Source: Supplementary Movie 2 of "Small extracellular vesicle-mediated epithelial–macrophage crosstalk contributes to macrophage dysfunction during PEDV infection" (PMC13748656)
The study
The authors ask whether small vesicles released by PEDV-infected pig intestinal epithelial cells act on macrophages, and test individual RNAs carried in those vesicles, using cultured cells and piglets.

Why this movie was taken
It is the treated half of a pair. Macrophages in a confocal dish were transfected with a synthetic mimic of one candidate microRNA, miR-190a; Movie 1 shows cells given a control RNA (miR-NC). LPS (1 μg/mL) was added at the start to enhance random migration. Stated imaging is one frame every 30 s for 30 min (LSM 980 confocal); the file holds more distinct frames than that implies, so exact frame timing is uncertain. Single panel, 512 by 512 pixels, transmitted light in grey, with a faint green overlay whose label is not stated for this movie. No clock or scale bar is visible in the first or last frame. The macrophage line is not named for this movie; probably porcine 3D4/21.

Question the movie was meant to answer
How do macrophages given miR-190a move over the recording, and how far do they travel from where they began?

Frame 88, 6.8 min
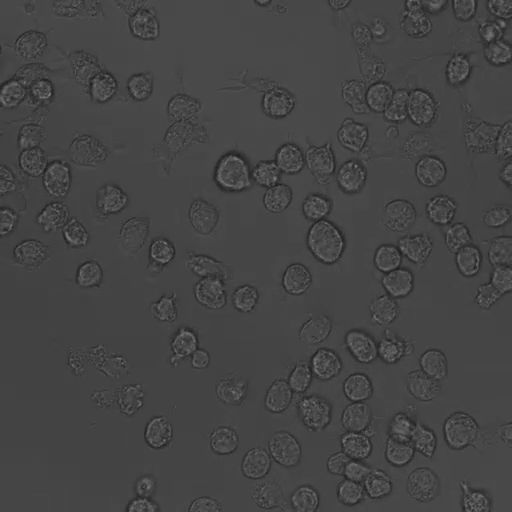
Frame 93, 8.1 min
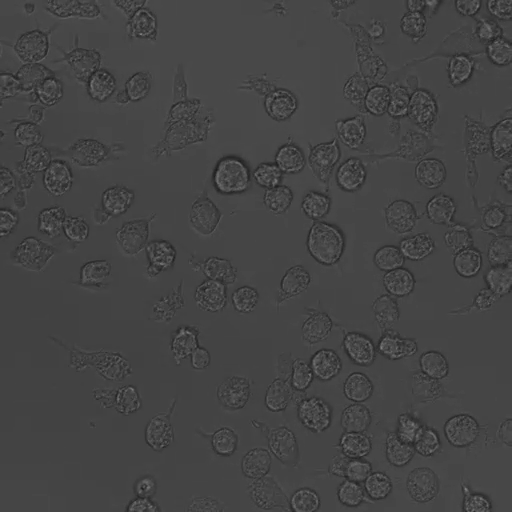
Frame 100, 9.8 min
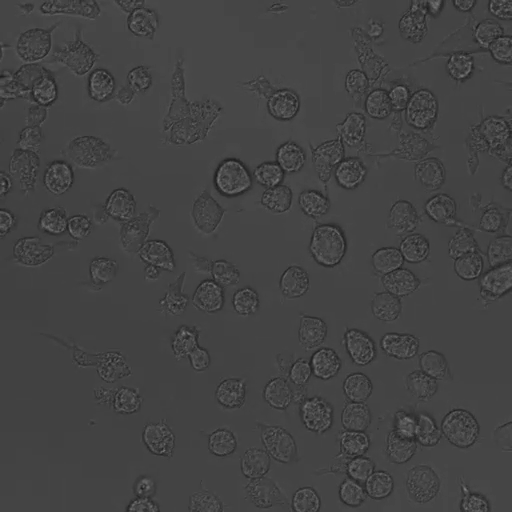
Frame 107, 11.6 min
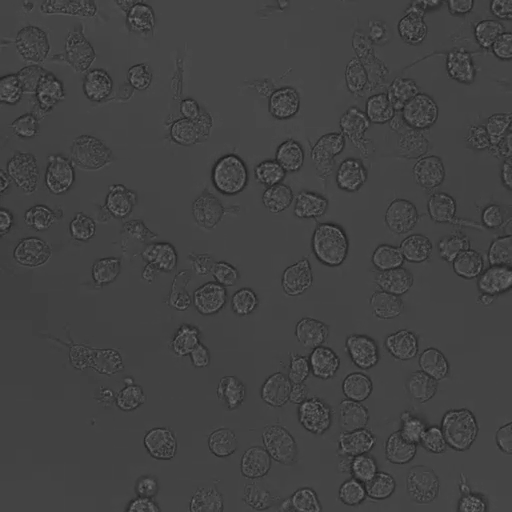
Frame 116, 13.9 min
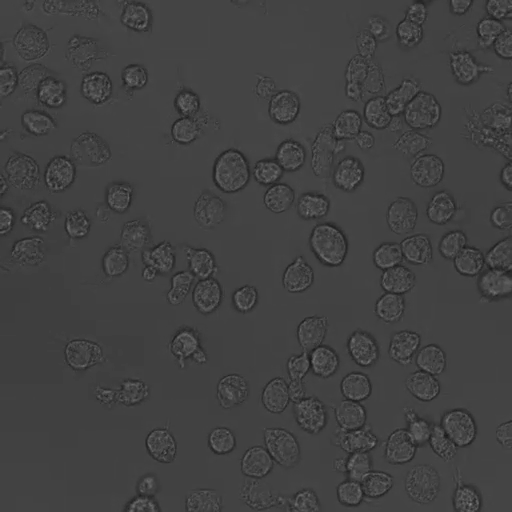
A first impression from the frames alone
Two macrophages appear joined by a thin, straight tether longer than a cell diameter. A thin process leaves one round cell at about frame 93. By frames 107-109 it runs as a fine line to a smaller body near the field edge, and both ends look attached. It is gone or unresolved near the end. The notes do not describe it. Macrophages are known to form tunnelling-nanotube-like bridges and also to leave tethers when touching cells part. Either would be a direct cell-to-cell route, separate from the secreted vesicles this study concerns. Transmitted light cannot show whether the line is continuous, hollow or lifted off the dish, and one end may be a retraction fibre that only passes the other cell.

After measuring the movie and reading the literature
Apparent cell bridge becomes a free-ended arm
In one event, a thin line that seemed to join two macrophages is last seen as a loose arm of one cell that shortens and swings in open space; whether its other end truly attached for a few minutes before that cannot be told.

Macrophages put out and withdraw thin arms. The question was whether one straight line in the miR-190a movie is such an arm or a bridge between two cells. First the limits: there is 1 event, unlabelled, in transmitted light. Whether its far end truly attached at its longest could not be tested, and two automatic tip measurements failed, so tip positions are read by hand with the help of intensity profiles.

The line itself is real. It stands above background in 14 of 14 frames from 99 to 112 (contrast 5.7-9.9 against a 99th-percentile background of 0.6-1.4). The 'replay' is the same recording with green added (frames 60 apart match at r = 0.93-0.965) and adds no evidence. At the stated interval the event lasts about 8 min, not 4.

From about frame 99 to 105 the line is some 1.6 cell diameters long and its far end overlaps the margin of the right-hand cell and a larger cell below. Attached and merely adjacent look alike here. Fine spikes near the right-hand cell mean that part of the line may even be that cell's own. At frames 109-110 the end lies a few pixels short of the right-hand cell, too close to its halo to settle the matter alone. The decisive frames follow. At 111-112 the end has drawn back by some ten pixels, and the line blurs from a width of 1.75-2.75 to 3.5-3.75 pixels. At 113-116, 4 of 4 frames show only a stub on the first cell, 25-30 pixels short of the neighbour's halo and pointing in changing directions. A structure anchored at both ends could not do this, so any link was gone by then.

The control movie shows such arms too: at least 7 cells in part of one frame have arms ending in clear medium, by one unblinded eye count, and the one isolated cell followed keeps its arms for about 20 min at the stated interval. Numbers in the two treatments cannot be compared, since contrast differs and there is one field each.

The source text and supplements do not describe it; Figs 4E and 5 could not be opened. The nearest paper opened, PMC5561213, already describes transient, lifted macrophage protrusions of which some connect; nothing beyond one example is left as new.

Seen: a real line, a free end, shortening, swinging. Inferred: chiefly an arm of one cell, about 78%. Open: a brief touch at 99-105, about 12%; two overlapping processes, about 8%. Mechanism and any link to miR-190a are untested.

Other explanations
1. Transient adhesive contact or TNT-like precursor, frames 99-105, then released: about 12%, of which an open channel is about 2%. For: ends overlap; such protrusions become connections in macrophages (PMC5561213). Against: no visible residue on the partner; nothing shows continuity.
2. Two processes, one from each cell, lying end to end: about 8%. For: fine spikes point left from the right-hand cell at 92-98. Against: from 106 on one smooth line shrinks towards the first cell.
3. Tether drawn out when these two cells parted: about 2%. The cell bodies are apart in all 16 frames sampled from 61 to 98; contact by a fine process, or before filming, is not excluded. The first cell does touch the next cell of the chain by a bright nub, possibly the root of the arm.
4. Compression, debris or scratch: <1%; it moves with the cell.

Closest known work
Nearest: PMC5561213 (opened, passages). Macrophage TNT-like protrusions longer than 8 um, above the substrate, with lifetimes followed in time-lapse, some leading to connections. Same: long, thin, lifted, transient. Differs: labelled RAW/LR5 cells, z-imaging, connections and transfer shown. Left as new here: nothing but one unlabelled example in another culture.
PMC6787037 (opened, passages): macrophage protrusions above and along the substratum, reduced by LPS/IFN-gamma. Differs: 3D labels, organelle transfer.
PMC9950420 and PMC10397319 (not opened; abstract openings only): retraction fibres and migrasomes of migrating cells; a possible identity, not tested.
PMC12539023 (opened, passages): 3D4/21 cells do not respond to LPS and look epithelial by transcriptome; relevant only if that line was filmed, which is not stated.

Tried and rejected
Ridge tracker: jumped to cell margins. Straight-line tip and gap test: lost the visible line at 100-107, so it fails its control; used only for the right-cell halo position at 110-116 and the stub at 113-116. Call-15 dots beyond the tip in 106-112 follow background; ridge contrast rises again there, at cell edges. Polar angle of the stub: contaminated by cell edges (17, 37, -29 and 12 degrees at 113-116), so the swing is read from images. Green channel: no line seen at the event in 4 sampled frames, mostly noise. Comparing arm numbers between treatments: not attempted, contrast differs about two-fold (SD 13.8-16.0 versus 6.1-6.8) and there is one field each. Two processes near (20-55,450) and (90,100) in Movie 1 touch or pass neighbours: bridges there are neither shown nor excluded, which weighs against any claim that bridges are absent.

